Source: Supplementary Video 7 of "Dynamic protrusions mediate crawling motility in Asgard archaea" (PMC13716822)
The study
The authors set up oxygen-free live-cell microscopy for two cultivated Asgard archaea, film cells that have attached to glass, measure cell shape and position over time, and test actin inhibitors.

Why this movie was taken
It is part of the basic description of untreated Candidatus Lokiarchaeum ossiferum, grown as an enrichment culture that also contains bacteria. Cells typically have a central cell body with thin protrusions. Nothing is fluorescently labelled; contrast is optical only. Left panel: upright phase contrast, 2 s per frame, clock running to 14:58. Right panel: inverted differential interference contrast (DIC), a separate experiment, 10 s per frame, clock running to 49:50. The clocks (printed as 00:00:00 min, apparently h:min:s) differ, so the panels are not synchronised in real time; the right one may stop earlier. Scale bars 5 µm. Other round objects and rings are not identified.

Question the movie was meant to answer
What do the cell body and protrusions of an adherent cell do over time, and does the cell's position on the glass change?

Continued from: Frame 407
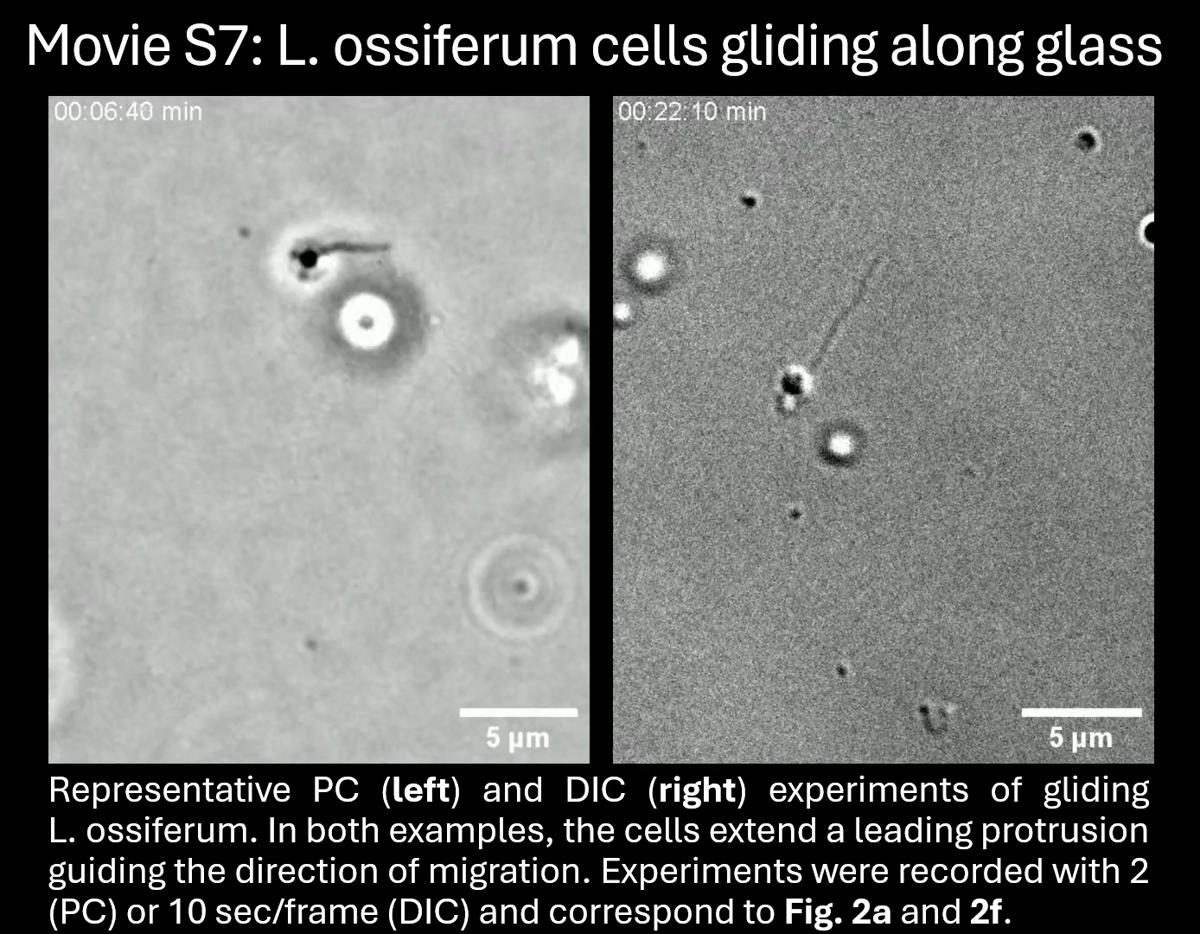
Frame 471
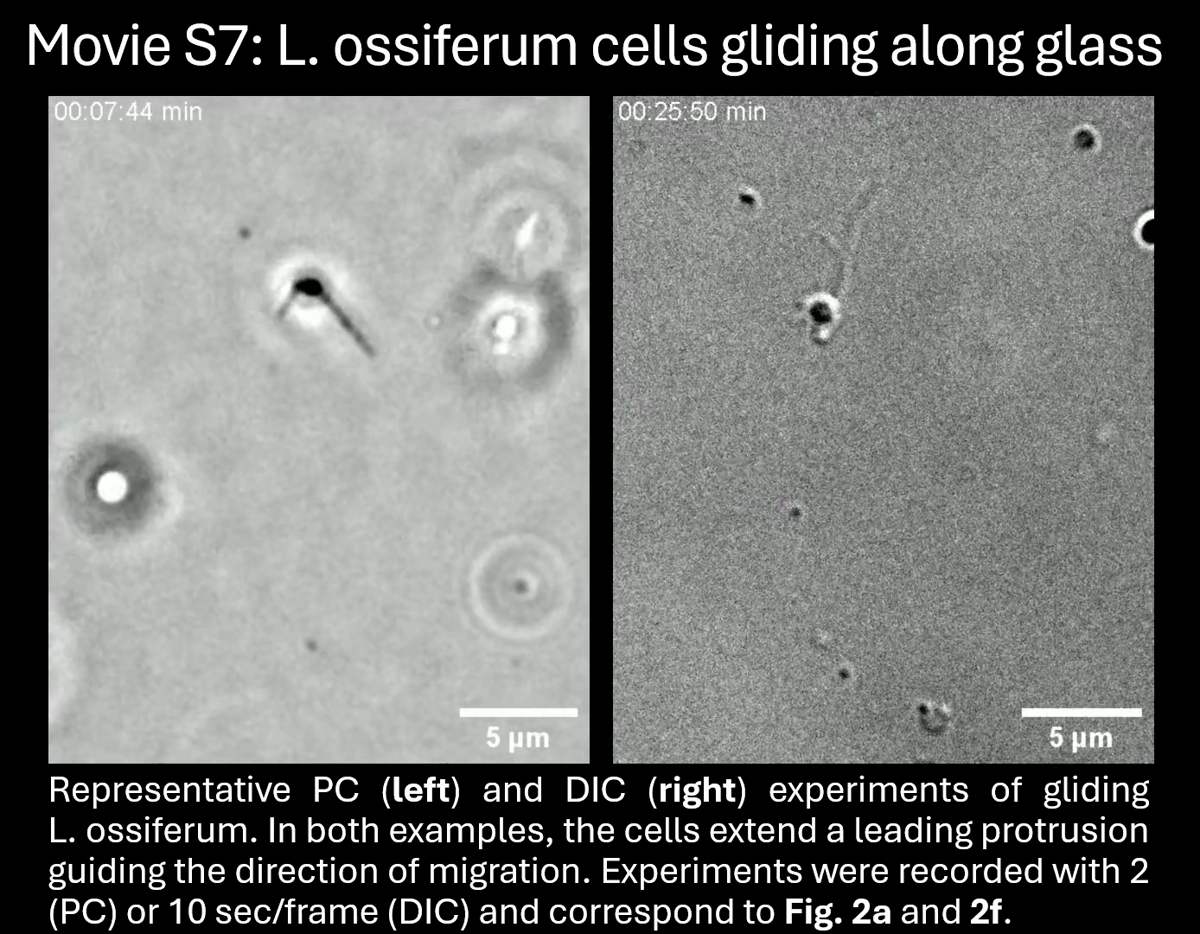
The phase-contrast cell loses its old front, then rebuilds one on a new heading. Between 6:40 and 6:46 the old leading arm sweeps to and fro by about 2 µm, pointing at 6:42 and 6:44 straight at a round particle moving past, so contact may have pulled it loose. By 6:50 it is gone from the focal plane, leaving a roughly 1 µm stub and a bright, blurred process. That reversed contrast suggests arms lifted off the glass, so tilting probably explains part of the earlier "retraction". For about 30 s arms flick in and out of view in different directions, as if the cell were testing holds. At 7:22 two roughly opposite arms show; one, already about 3 µm long, swings to a new line by 7:24 and keeps it, reaching about 4 µm by 7:44, turned some 50° from the old heading. The body creeps only 1.2 µm, roughly between this arm and a shorter one. Pulls from both could balance that way, or the cell may be loosely held.

The DIC cell glides about 3 µm in uneven steps, following an arm that bent first. The arm ends near 6 µm because its tip advanced too, so extension and traction roughly balance. A thin side branch appears late, perhaps a rival front.

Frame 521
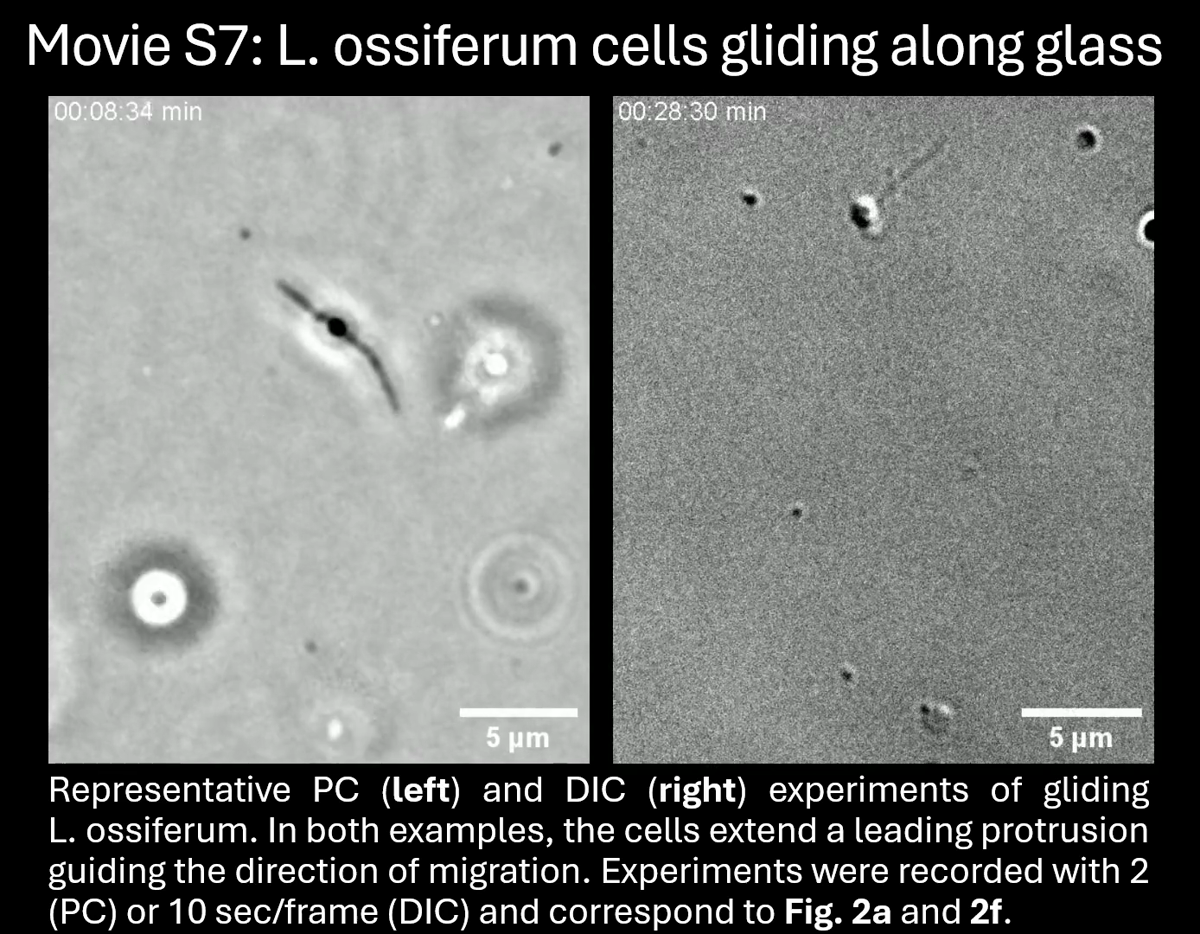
The phase-contrast cell settles its contest between two fronts: the longer arm leads and the shorter becomes the tail. The body hardly moves until 7:52, then advances about 2 µm, slowing after 8:18. The leading tip creeps forward throughout, so the arm still grows from about 4.0 to 4.5 µm. Until 8:10 the rear arm keeps an elbow near the body's former position, and its path length increases from about 2 to over 3 µm. The body may therefore move along the base of the leading arm, leaving drawn-out membrane behind. By 8:18 the rear tip swings about 2 µm into line, probably as a rear hold releases, with no particle beside it.

The DIC cell again bends its arm before turning. Its body then surges about 3 µm between 27:10 and 28:00 while the faint tip moves much less, shortening the arm from about 6 to 4 µm, consistent with traction against a gripping tip. It then stalls, perhaps slipping back slightly. The possible rival side branch is no longer visible.

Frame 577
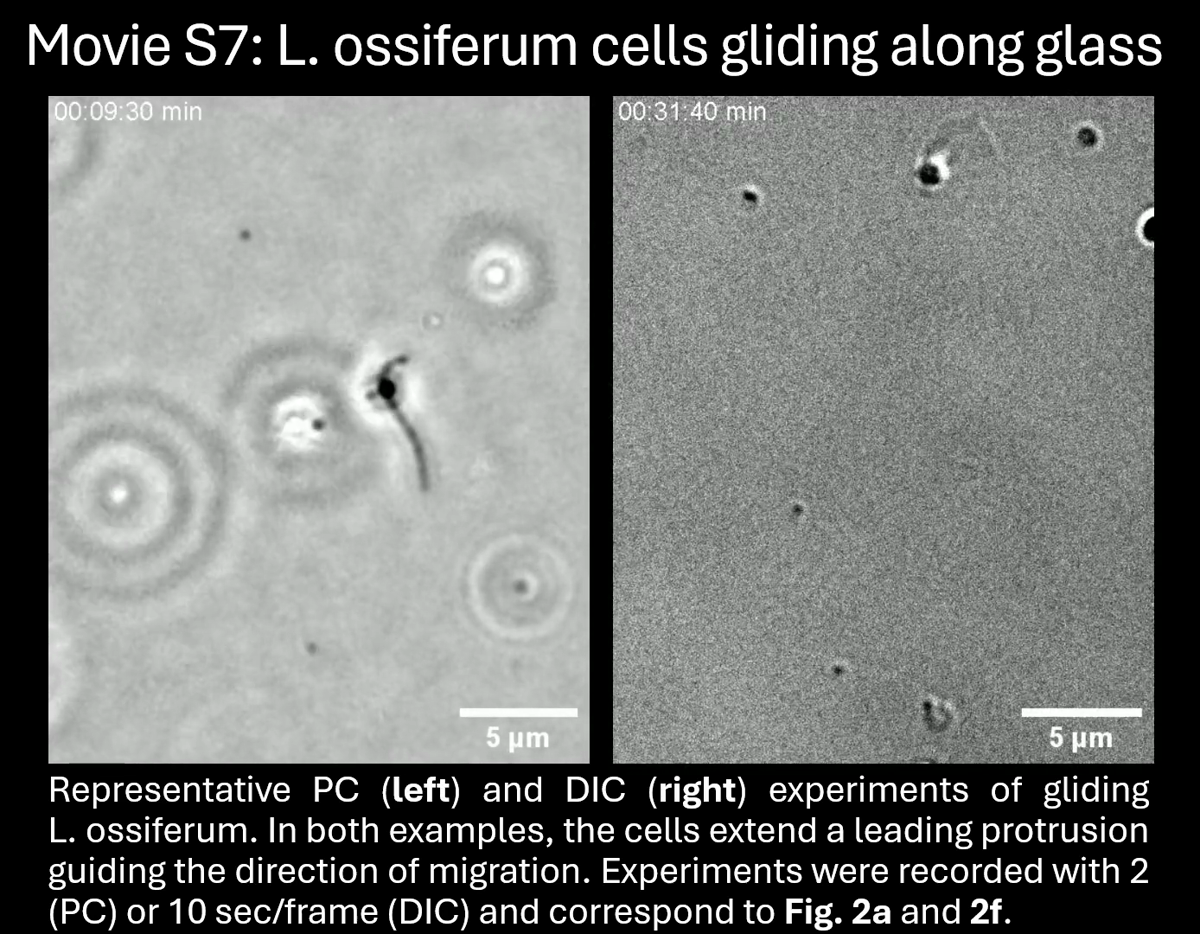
The phase-contrast cell is now moving with front extension and body advance nearly matched. Its body covers about 3.2 µm in 56 s, the tip travels almost equally far, and the leading arm stays 4.4–4.9 µm long. The body slows from 9:02 to 9:10 while the tip advances, then makes up the distance, so the two processes are not rigidly locked.

The rear is less stable. The 3 µm tail swings up at 9:00, shows only as a stub with a bright, blurred patch at 9:02, reappears at 9:04–9:06 and again at 9:18, and by 9:22 points to the body's other flank. Such flicker within seconds fits a loose tail tilting and sweeping better than retraction and regrowth, and passing particles may have disturbed it. Steady progress throughout suggests that the tail is not needed for propulsion.

The DIC cell advances about 3.3 µm. A side arm of about 2 µm is visible from 30:00 to 31:20; it begins on the flank but trails behind the body by 31:00, so it is more like a tail than a rival front. The leading arm curls into a hook from about 30:20, possibly before another turn.

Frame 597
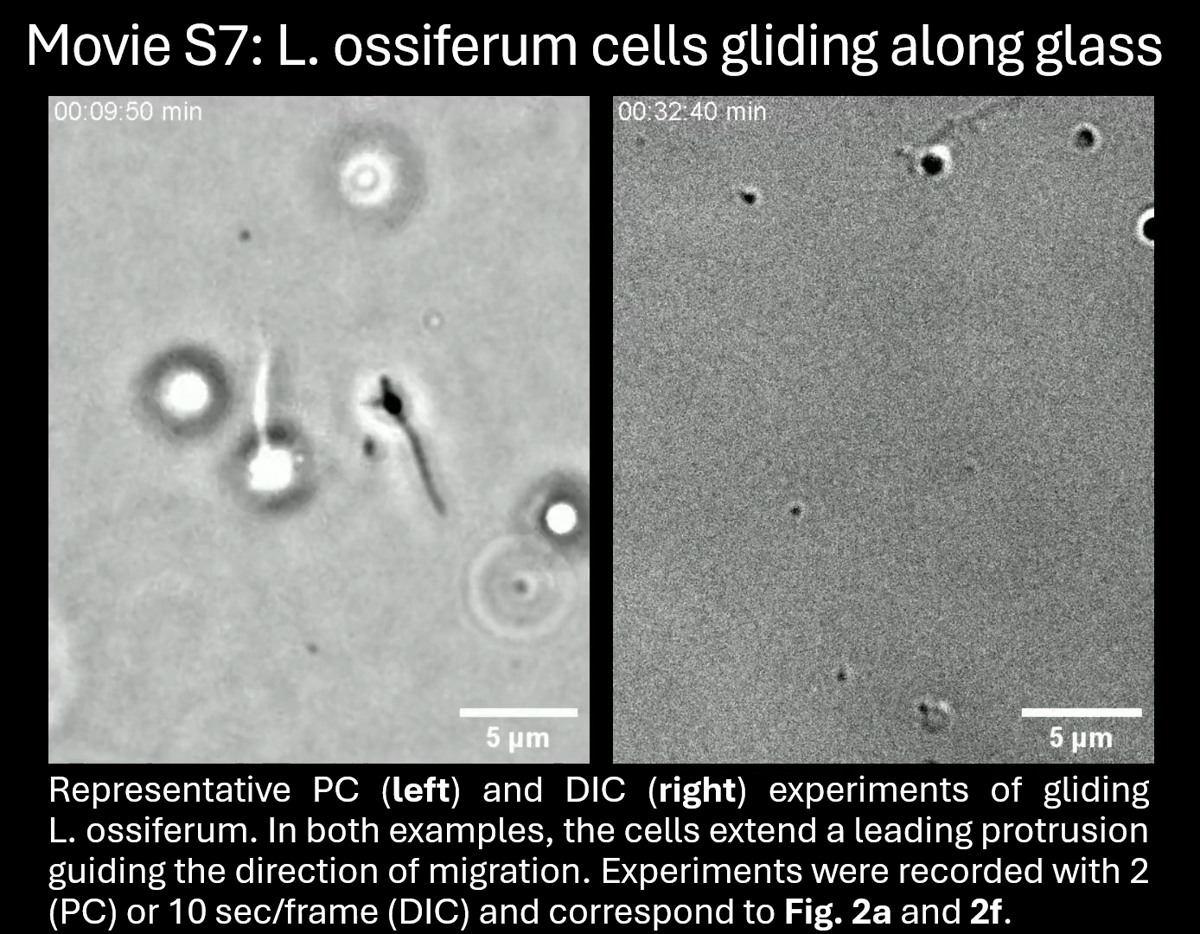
The phase-contrast cell returns to its extension phase: the front grows while the body lags. Up to 9:46 the body creeps only about 0.2 µm, but the leading tip moves about 0.9 µm, mostly before 9:42, and the bowed arm straightens as it lengthens from about 4.5 to 5.1 µm. By 9:50 body and tip have stepped forward together by about 0.4 µm. The arm does not shorten in this step, so traction is probably accompanied by further extension. The rear arm unhooks by 9:34 and later shortens from about 1.5 to 1 µm, through retraction or tilting. A floating body with a long process, possibly another detached cell, wanders nearby while this cell keeps its heading, again favouring attachment.

The DIC cell's hooked arm straightens by about 32:10 and reaches the field edge, at least 4.6 µm from the body, which creeps only about 0.5 µm. The hook was therefore a transient bend, perhaps of a loosely held tip, rather than a committed turn back.

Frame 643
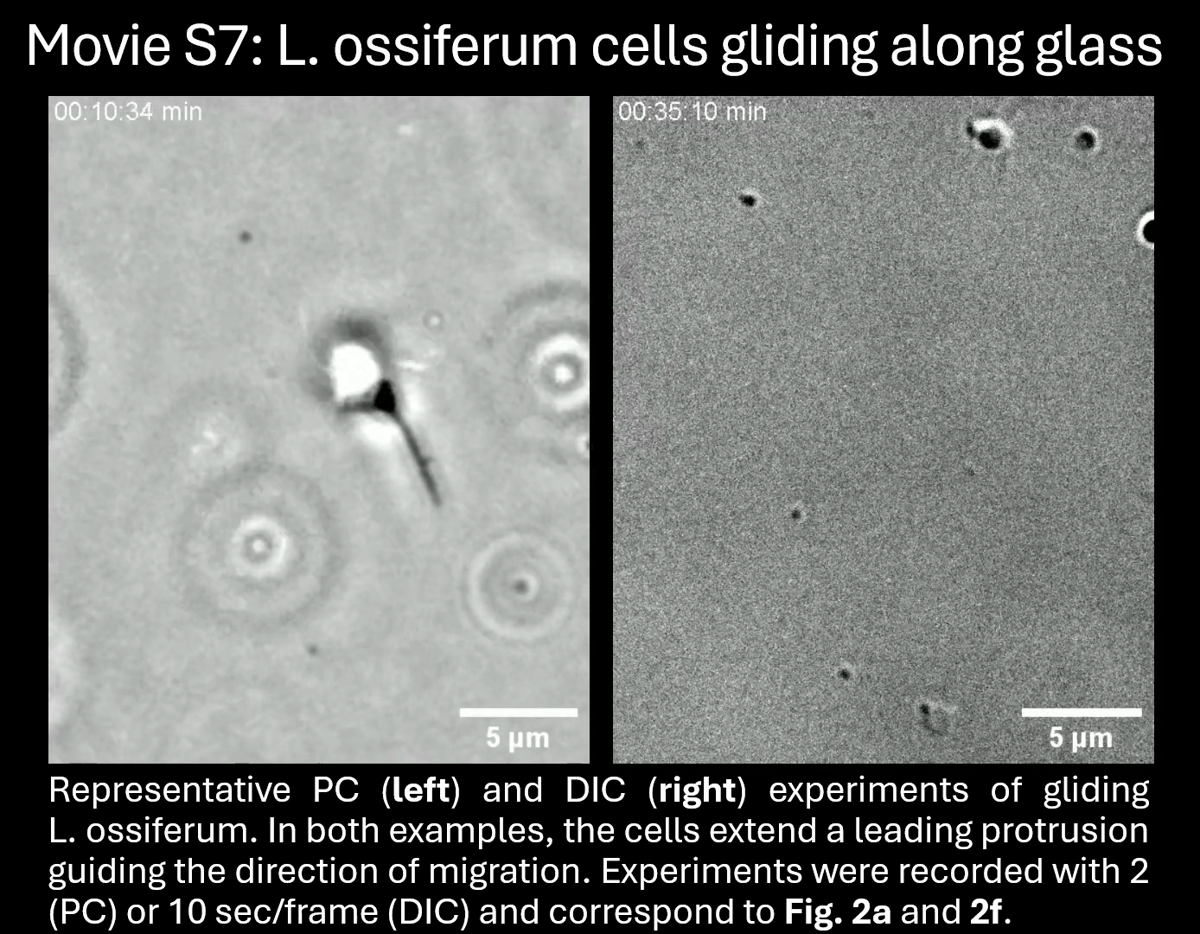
The phase-contrast cell overextends, then pulls its front back without gaining ground. Up to 10:20 the leading arm grows from about 5.2 to 6 µm, while the body edges forward slightly and then slips back. By 10:34 the tip has withdrawn about 1 µm, yet the body ends roughly 0.3–0.4 µm behind its start. The arm therefore shortened toward the body, as expected if the front grip failed while the body or its side arm held better; a small nub also forms along it by 10:32. The floating body with processes, possibly a detached cell, comes within 2 µm at 10:16–10:20, backs off, and returns to overlap this cell by 10:34, so it may have disturbed the grip. It is out of focus, so contact is unproven and the apparent body broadening is unreliable.

The DIC cell advances about 2.5 µm in two bursts, around 33:10–33:30 and after 34:30, while neighbours stay put. A branch ahead of the body, visible from about 33:00, reaches nearly 2 µm by 34:30. The body then draws up to its base, veering slightly toward it, and the branch comes to point backward by 35:00. It may be turning from a rival front into a tail.

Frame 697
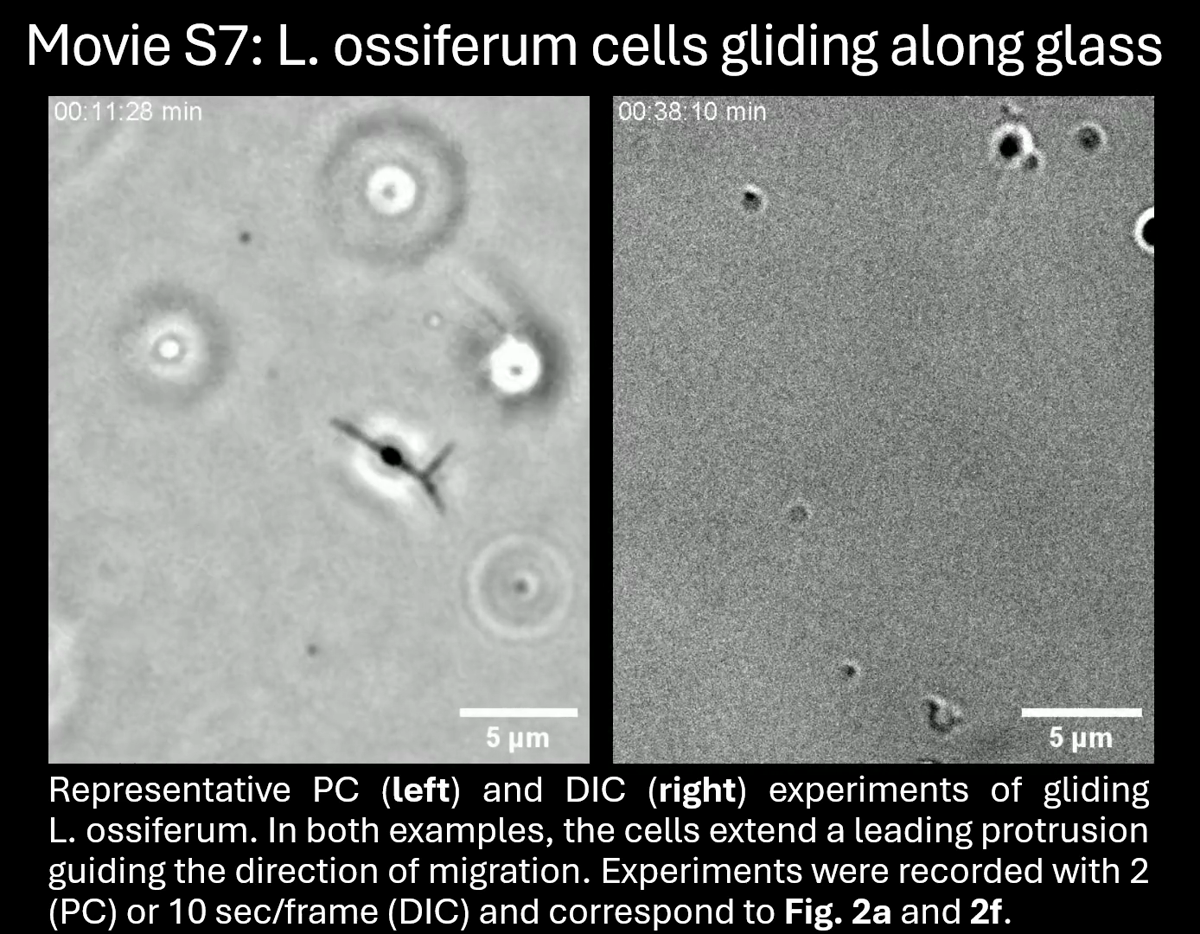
The phase-contrast cell has regained a front grip and shortens its leading arm against it. The front tip stays within about 0.3 µm while the body-to-tip distance falls from about 4.8 to 3.2 µm. The body barely moves until 10:52, creeps forward until 11:20, then shifts more than 1 µm by 11:28. That last shift is about as much sideways as forward: the bent rear arm straightens, bringing rear tip, body and front fork into one line. Tension between two holds, freed when the body itself lost grip, would explain this. The rear tip stays nearly put as its arm lengthens from about 2 to nearly 3 µm, so here the tail seems anchored rather than just dragged.

A nub on the leading arm becomes a branch. It is about 1 µm long by 10:58, looks like a mere nub again at 11:12 and 11:20, and reaches 1.7 µm by 11:28, so it probably grows while tilting in and out of focus. The floating body departs without dislodging the cell.

The DIC cell, now near the field edge, shifts only about 1 µm. A thin arm trails behind it and lengthens to about 3 µm by 37:50, while short projections come and go around the body; slight defocus at 38:10 makes the arms hard to follow.

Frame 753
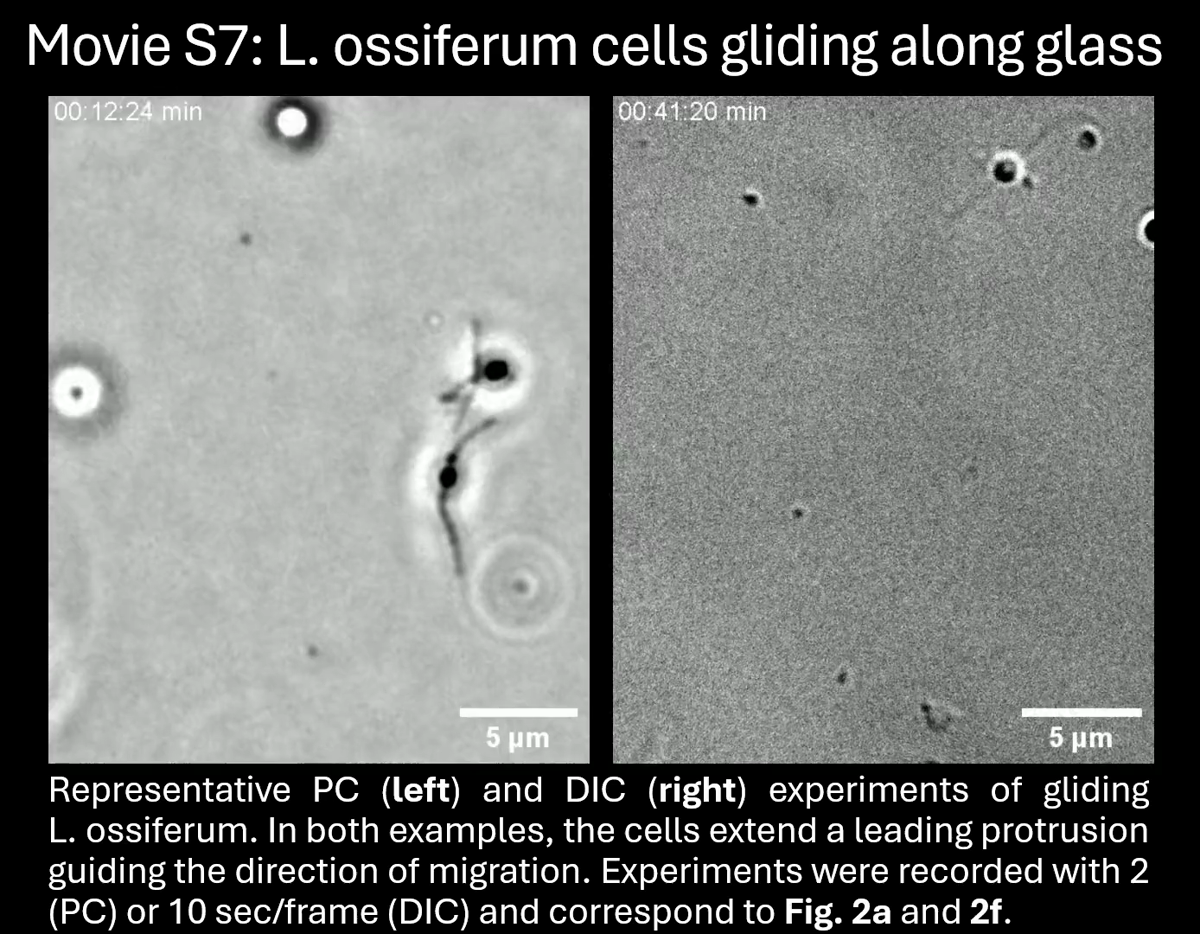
The phase-contrast cell drops its tail and rebuilds its polarity. Between 11:34 and 11:36 the rear tip comes forward about 2.4 µm and its arm shortens from about 2.9 to 1 µm as the body jumps 0.5 µm, so the rear hold suggested earlier let go abruptly. The body slides along the base of the leading arm to the fork by 11:48, while the tip of the side branch hardly moves. The body then stalls until 12:04 as the leading arm grows from about 3.2 to 4.2 µm. When the body advances again, the former branch trails behind and stretches to about 3 µm. A rival front has thus become a tail, so an arm's role is apparently not fixed. The bead on this tail may be body material drawn out under tension.

The floating body comes into sharp focus by 12:06 with several thin arms. It is probably another cell landing on the glass, as floating cells do in a companion recording from this study. Its arms overlap this cell's tail, but contact is unproven.

The DIC cell now lies between two opposed arms. From 38:20 a thin process reaches from its body toward the neighbouring object and by 39:40 arches past it, while the trailing arm of about 3 µm persists on the opposite side. The body stalls until about 40:10, then edges roughly 0.5 µm toward the rear arm, perhaps the weaker side of the pull yielding.

